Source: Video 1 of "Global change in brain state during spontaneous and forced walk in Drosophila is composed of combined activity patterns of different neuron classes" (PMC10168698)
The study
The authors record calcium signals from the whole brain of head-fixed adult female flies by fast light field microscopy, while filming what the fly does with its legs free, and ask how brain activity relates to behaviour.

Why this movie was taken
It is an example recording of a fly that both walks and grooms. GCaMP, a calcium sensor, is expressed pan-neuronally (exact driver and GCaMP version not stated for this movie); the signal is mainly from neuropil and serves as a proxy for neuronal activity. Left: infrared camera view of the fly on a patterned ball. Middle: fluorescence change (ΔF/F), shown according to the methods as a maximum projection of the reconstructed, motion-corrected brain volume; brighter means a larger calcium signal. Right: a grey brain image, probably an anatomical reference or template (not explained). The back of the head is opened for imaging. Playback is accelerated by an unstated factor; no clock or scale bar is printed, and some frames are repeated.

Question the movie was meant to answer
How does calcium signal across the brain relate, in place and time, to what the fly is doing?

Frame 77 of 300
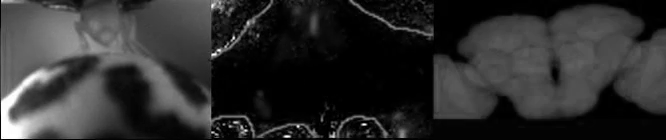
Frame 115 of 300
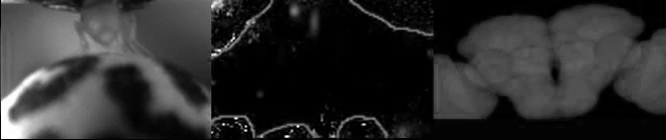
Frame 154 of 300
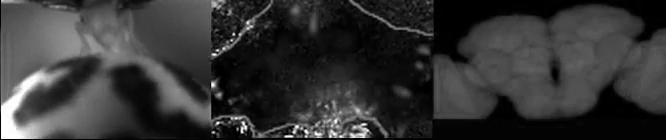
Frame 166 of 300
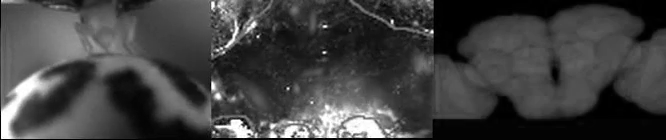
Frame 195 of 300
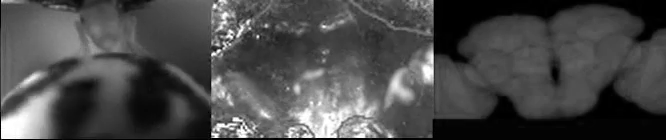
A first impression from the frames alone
A resting dorsal patch ramps up, then drops out as movement starts. Frames show the patch growing through about 103-125, still bright at 129-137, much dimmer at 146 and hard to find by 154-163, although ΔF/F of the surrounding neuropil is rising. A shared background increase should lift it, so its fall suggests a real loss of activity or masking by a baseline shift. Inference: it could be a rest-state or modulatory population that switches off when the fly moves, opposite to the dominant brain-wide rise. The patch also came and went at rest (about 18-77), so its ramp alone does not predict movement.

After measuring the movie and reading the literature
A resting brain spot fades before walking starts
A small spot at the top of one side of a resting fly's brain brightens and fades twice; its second fade begins before the fly moves and does not speed up when it moves, so this single start of walking does not show that movement switches it off.

The decisive test, many walk starts with depth-resolved traces, cannot be run: this movie has one patch and one start of walking. What follows concerns that one event.

While the fly sits still, a round spot glows at the top of its brain, on one side of the midline. The first reader saw it grow, then drop out as the fly moved, and suggested neurons that switch off with movement. The spot is real. With surround subtracted it swells twice at rest, peaking near frames 17 and 127 with a trough near 87, while the mirror position stays dark.

The timing does not fit a switch. The second decline starts at frames 127-130; the brain-wide rise comes at 139-142 and the first ball movement at 144. Its earlier decline, at 50-75, was at least as steep and no movement followed. Extending the pre-movement line predicts 76 at frame 162, and 91 is observed, so the fall did not speed up with movement. What changes quickly is the surround, rising 1.81 grey levels per frame. The movie is a maximum projection through depth, so signal elsewhere swallows the contrast. At frame 164 the spot is still plain.

Some measurements go the other way. The spot's own value falls to 61 by frame 190, which masking cannot cause, and it does not clearly return. The surround-subtracted fall after onset is slightly steeper than any at rest. Signal from other depths may also prop up the spot's pixels and hide a faster fall. A rest-gated population therefore remains possible.

Another pan-brain movie, Video 6, offers a control. Of 14 local peaks before motion, 11 faded by 40% or more during rest and only 3 after motion began. These sites are few, from one fly, and perhaps not independent. One spot there does fade across onset, much as here. Videos 7 and 8 were weak tests.

The paper does not mention this patch. It reports brain-wide increases, a walk-inhibited component elsewhere, components it takes as unrelated to walk, and onset trials in which some superior components drift downward. Schaffer et al. describe dorsal midline cells anticorrelated with running and local clusters little affected by locomotion. Either could cover this spot; its identity is unknown.

My reading: ordinary local resting activity whose decline coincided with, and was then buried by, the walking response.

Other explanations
A. Walk-suppressed or rest-gated population (about 18%). For: real late fall, no clear recovery, Video 6 spot (36,140) also falls across onset, published dorsal cells anticorrelated with running, and the source paper's own SIP-SMPd pan-neuronal and SLP-Alpha Vglut trials that drift down around walk onset. Against: fall precedes motion and does not accelerate; one onset only.
B. Preparatory fall (about 5%). For: starts 14-17 frames early; the EB average trace turns down near onset and SMPl-SIP has a hump before it (Figure 6). Against: the earlier equal fall at 50-75 was followed by no movement.
C. Movement or focus artefact (about 5%). For: head movement at onset is plausible; bottom-arc registration fails from 160. Against: right ridge shifts at most 0.2 px, with an imposed 2 px shift recovered; spot centre stays within about 2 px. But the ridge may be a fixed mask edge, and depth shift is untestable in a projection.
D. Bleaching or rescaling (about 2%). Against: the spot rose again over 90-127 and other structures rise while it falls. Negative dF/F appears black, so low values are lost.

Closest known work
Nearest: PMC10495430 (Schaffer et al. 2023; passages opened). Most neurons correlate with running, a minority are anticorrelated and concentrated in the pars intercerebralis; residual activity of small spatial clusters depends little on locomotor state. Same: local activity on top of a global locomotor signal. Differs: cellular SCAPE imaging over many bouts; this patch is off the midline and unidentified. Left as new: nothing established.
PMC10168698 (source paper, opened): AVLPshell inhibited by walk; superior components with downward trials; components unrelated to walk. Differs: no one-sided dorsal patch described.
PMC6395010 (Aimon et al. 2019; passages opened): same method, global increase with walking, spontaneous activity including asymmetric voltage switches. Differs: no resting dorsal calcium patch in the passages read.

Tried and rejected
Switch-off locked to movement: fall predates motion and does not accelerate. Loss complete by 154-163: refuted by raw trace and profile. Pure masking: refuted by raw core falling to 61. Shared display change: strip and patch uncorrelated at rest. Bottom-arc registration was meaningless after about 160 and was discarded. First slope script crashed partway and was rerun. Template overlay shows different scale/tilt, so no neuropil is named. Video 7 spots were weak. Four further searches found nothing closer. The 40% fall count was added after the first draft; sites were picked at rest from one movie, several peaks were already falling at frame 1, and neighbouring sites may not be independent.

